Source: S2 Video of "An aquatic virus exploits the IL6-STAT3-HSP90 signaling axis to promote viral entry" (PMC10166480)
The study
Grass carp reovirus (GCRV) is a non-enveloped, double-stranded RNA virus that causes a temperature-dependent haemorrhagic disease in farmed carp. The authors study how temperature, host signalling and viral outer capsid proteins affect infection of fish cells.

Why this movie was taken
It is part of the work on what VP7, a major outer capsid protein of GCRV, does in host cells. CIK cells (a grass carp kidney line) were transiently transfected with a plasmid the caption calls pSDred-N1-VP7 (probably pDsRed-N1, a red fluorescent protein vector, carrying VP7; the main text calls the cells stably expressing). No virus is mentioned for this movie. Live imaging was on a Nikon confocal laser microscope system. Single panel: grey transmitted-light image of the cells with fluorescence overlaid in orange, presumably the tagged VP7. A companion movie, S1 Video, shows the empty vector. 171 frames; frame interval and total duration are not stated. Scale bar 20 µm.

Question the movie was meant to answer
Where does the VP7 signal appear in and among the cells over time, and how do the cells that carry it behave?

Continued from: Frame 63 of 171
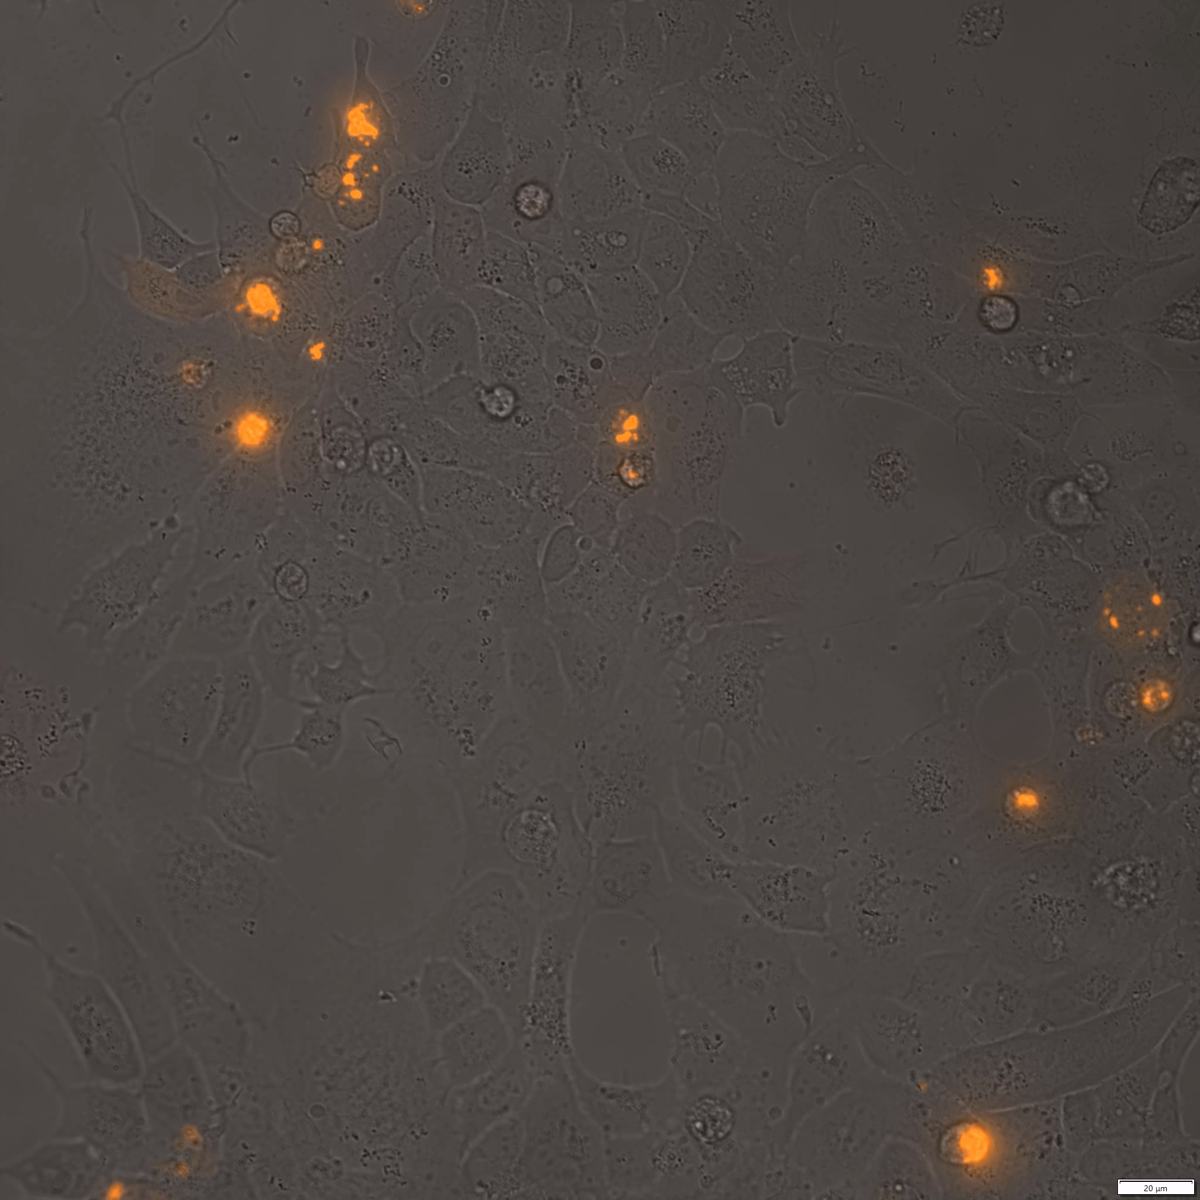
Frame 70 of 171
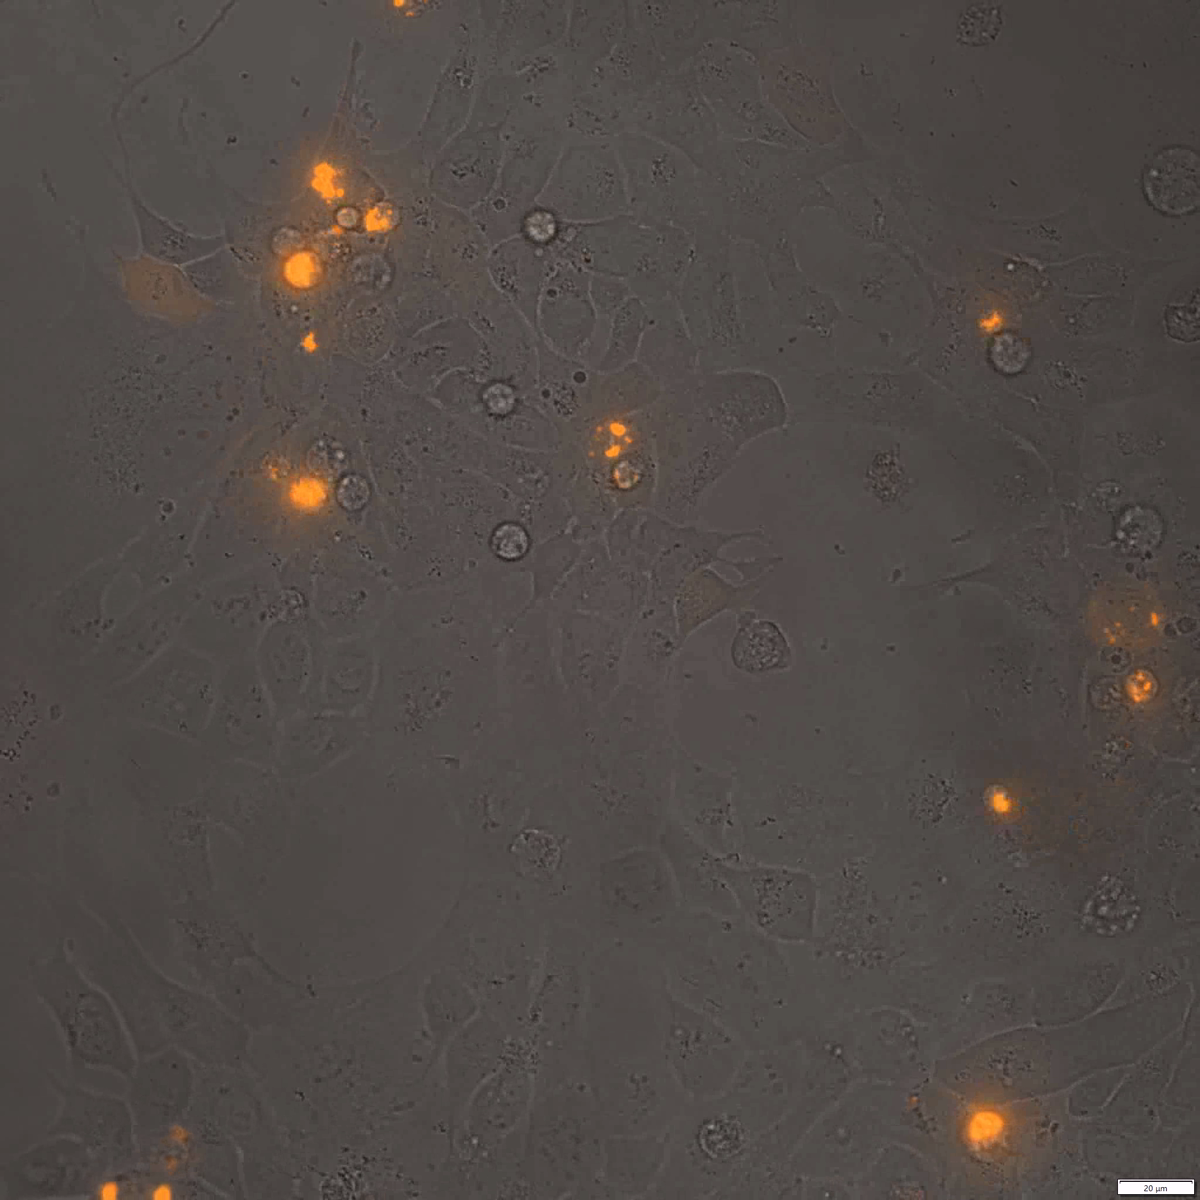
Another VP7-bearing cell in the main group now rounds, and its granules are packed as it shrinks. It first loses area while the granules stay scattered, then within about one frame draws them into a small round body, which again fits late cytoskeletal collapse. Its process-bearing neighbour pulls its VP7 mass back by about 18 µm, leaving a thin strand. A third cell gathers its satellite granules into one mass.

The round cell that left the group moves roughly 20 µm the opposite way, and a dim, crumbly labelled cell also shifts until it touches it. Both end up beside unlabelled round cells. Loosely attached cells may be collecting there, but adhesion between them or pushing from below cannot be excluded.

VP7 level alone does not set this outcome: a hazy cell at the sheet's edge stays spread without granules, while at least one unlabelled mid-sheet cell rounds. On the far side, a cell gains haze as its granules become less prominent, perhaps renewed synthesis or a focus shift.

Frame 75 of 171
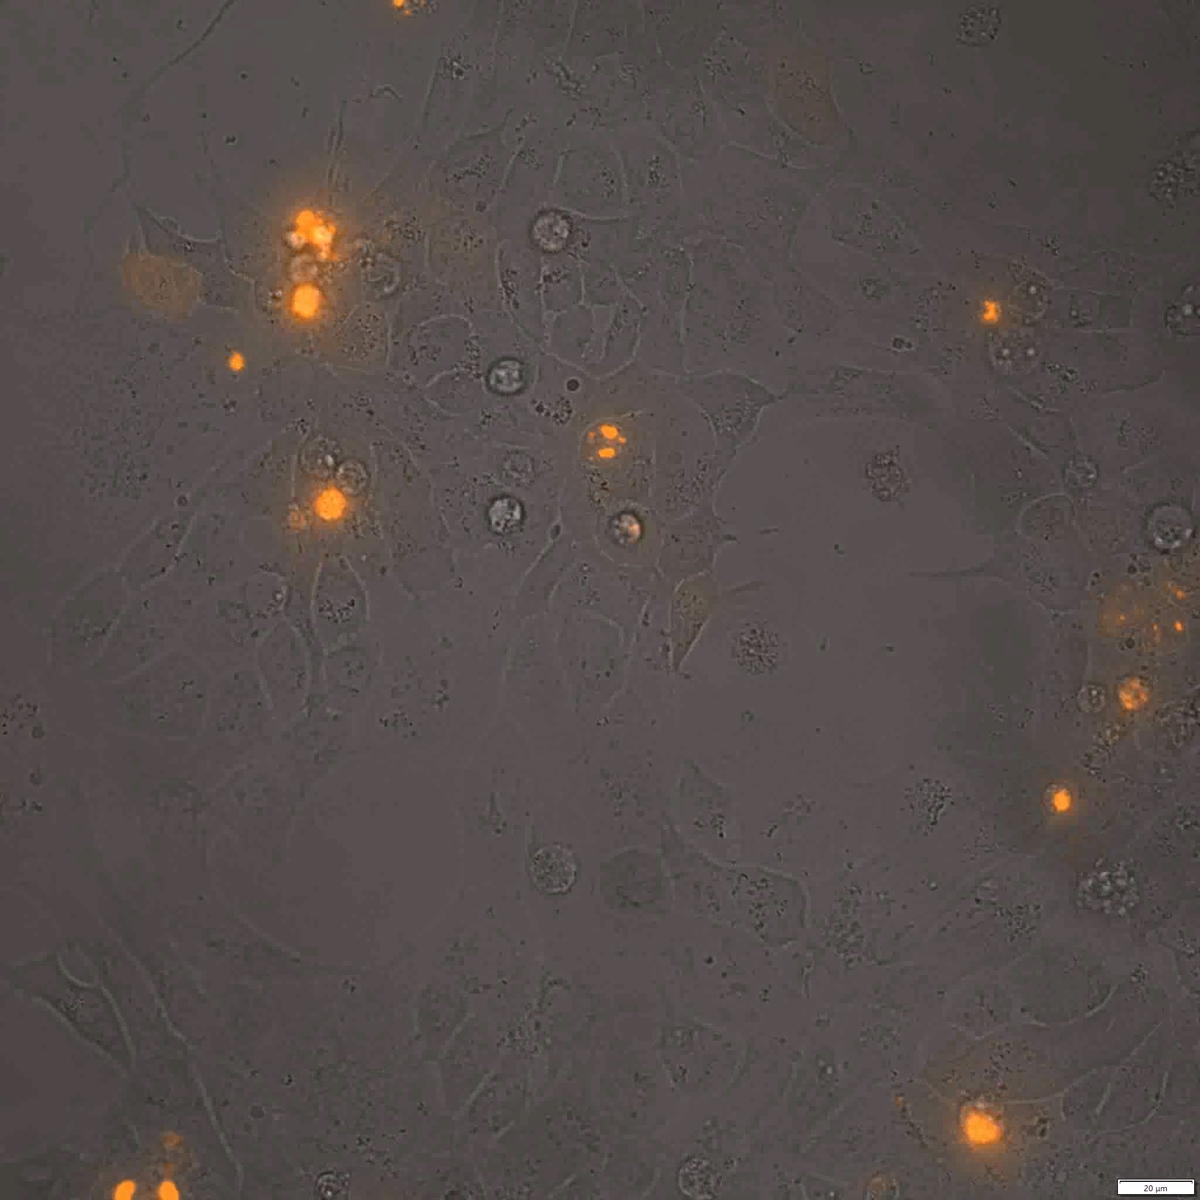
VP7-bearing cells are changing their contacts more than their VP7 pattern. In the main group, the process-bearing cell keeps drawing its VP7 mass inward, while the newly rounded cell moves about 15 µm until the two signals nearly touch. Residual contraction or loose adhesion could pull them together; the separate masses seen earlier argue against assuming fusion.

Mid-sheet, the small round partner stays beside its neighbour, then shifts about 14 µm within one frame, suggesting a sudden loss of attachment. The upper cell keeps its granules separate and in place. A compact VP7 body only a few micrometres wide also leaves the main group, covering about 20 µm in two frames before nearly stopping. With no clear cell outline, it is probably a cell fragment or shrunken cell, so VP7 may be shed in debris, although uptake by another cell is not shown.

Two unlabelled round cells lose their smooth outlines, leaving granular patches, which suggests lysis, though focus could contribute. Death remains nonspecific to visible VP7.

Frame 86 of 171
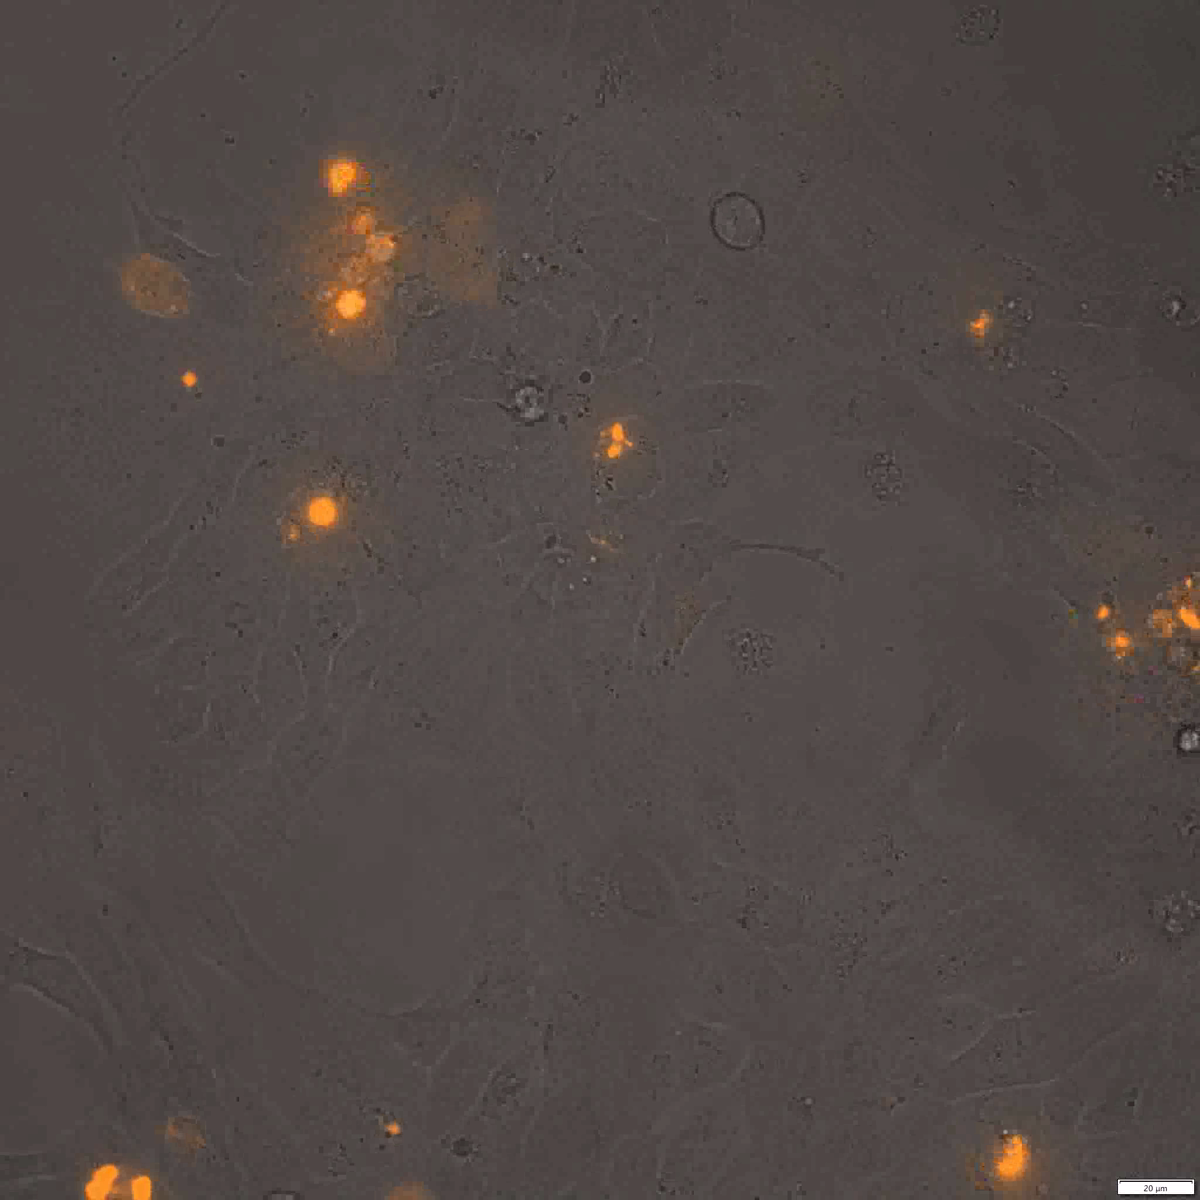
VP7-bearing cells are now breaking down, not only rounding. The small round cell mid-sheet drifts against an unlabelled round cell, then loses its outline within about two frames. Scattered, dim VP7 specks remain, so it probably ruptured and released its cargo. The unlabelled cell it touched pales and breaks into granular debris two to four frames later. Something released from the first cell could have harmed it, but both may simply have been dying already.

The main group also gains cargo from outside: a small VP7-bearing body travels about 40 µm from the upper edge over several frames and settles beside it. Some signal there is therefore delivered, not made locally. Contact does not show uptake, and the group's masses keep separating and rejoining. Meanwhile, haze rises in a spread cell alongside, probably late expression, though VP7 taken up from debris is possible.

On the far side, haze fades as compact bodies brighten, and another labelled body moves in from below. Another unlabelled round cell swells and smooths, suggesting failed volume control, so death still occurs without visible VP7.

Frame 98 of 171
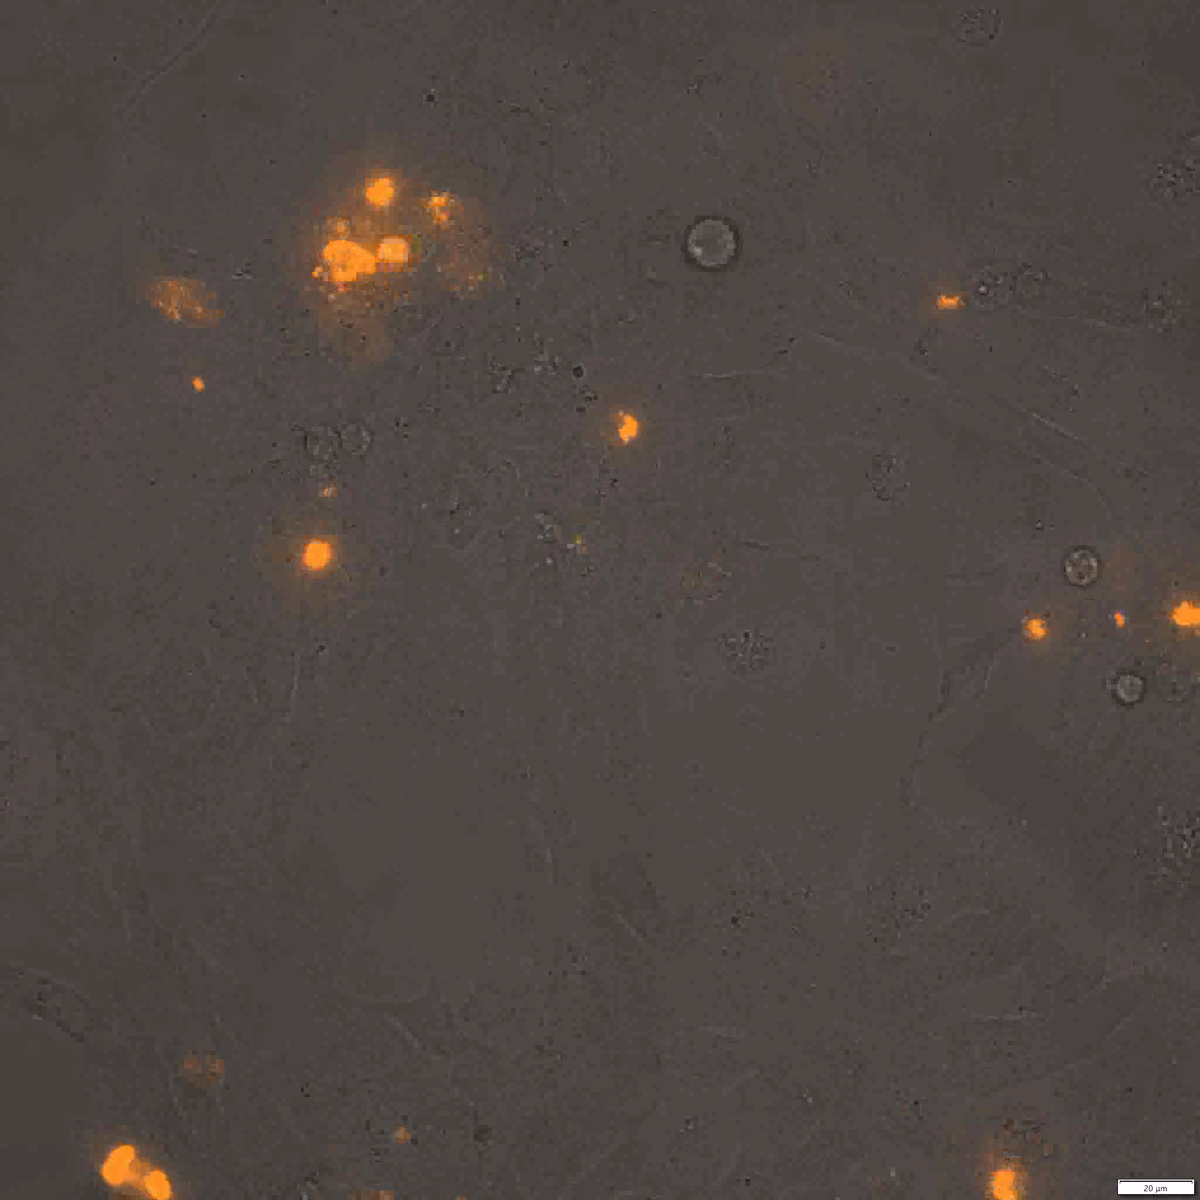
VP7 is condensing in cells that had held it only as haze. The hazy cell at the sheet's edge, now oval, gains granules gradually as its outline becomes irregular; if this is the cell I noted earlier as staying granule-free, it was delayed, not exempt. The spread cell beside the main group stays smoothly labelled until near the end, then turns patchy and speckled within about two frames. Haze before granules favours its own synthesis over uptake of debris.

In the main group, VP7 granules form a ring roughly 15 µm wide around a darker centre, then pack into a compact mass within a few frames. The centre could be a nucleus or vacuole excluding VP7, and its host cell may be collapsing; overlap with neighbours leaves this uncertain.

The bright round cell below moves about 11 µm and parts from the dim, crumbly labelled cell that had been stuck to it, which is left behind as a small speck. The speck is therefore probably that cell's remnant, not a piece shed by the bright one. Nearby, an unlabelled round cell loses its outline and leaves granular debris, so apparent lysis still does not require visible VP7. The swollen unlabelled cell remains intact.

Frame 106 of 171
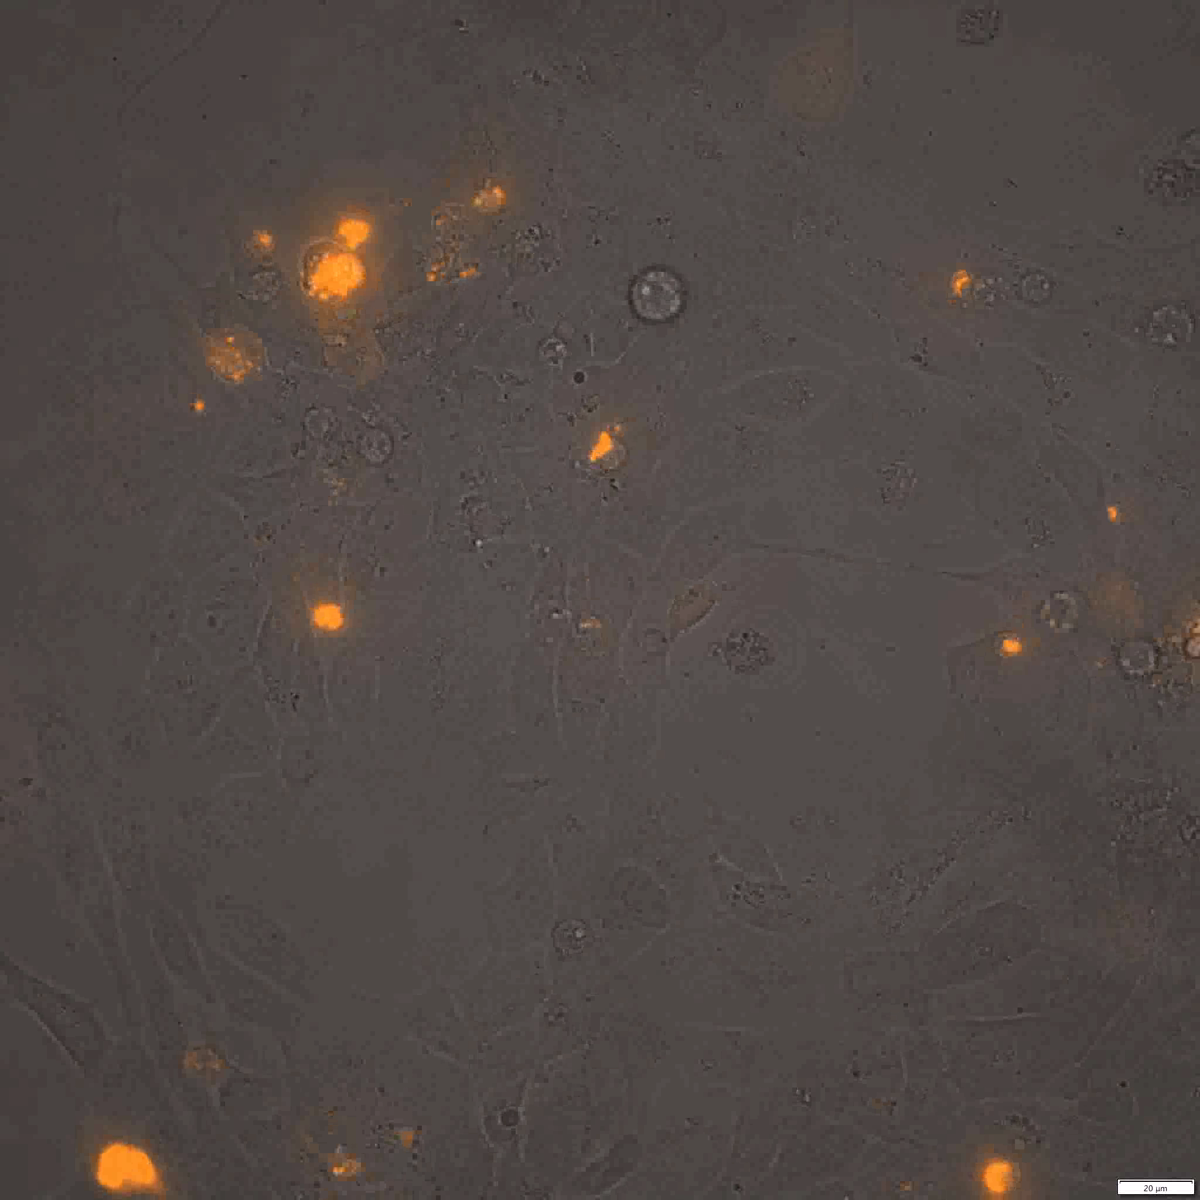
VP7-bearing cells in the main group continue to collapse, and one probably loses its membrane. The spread cell that had turned patchy loses most of its haze within a few frames. It leaves a granular remnant with bright specks, and a small labelled body lies beside it. Leakage of soluble VP7 while granules stay behind would explain this, although condensation and sharper focus may contribute.

Next to it, several masses come together over a sharply outlined, vesicle-filled round cell, with VP7 along one side. Overlap of neighbouring bodies could give this picture as easily as packing within one cell. Below them, another spread cell still holds smooth haze. The edge cell that had only just formed granules rounds and shifts about 19 µm with its granules still scattered, so rounding does not require packing.

Mid-sheet, the persistent granules press into an elongated mass against a pale round body, which could be their shrunken host or a separate unlabelled cell. The bright round cell below moves another 17 µm, leaving the remnant of its former neighbour behind. The swollen unlabelled cell drifts about 20 µm but stays intact.

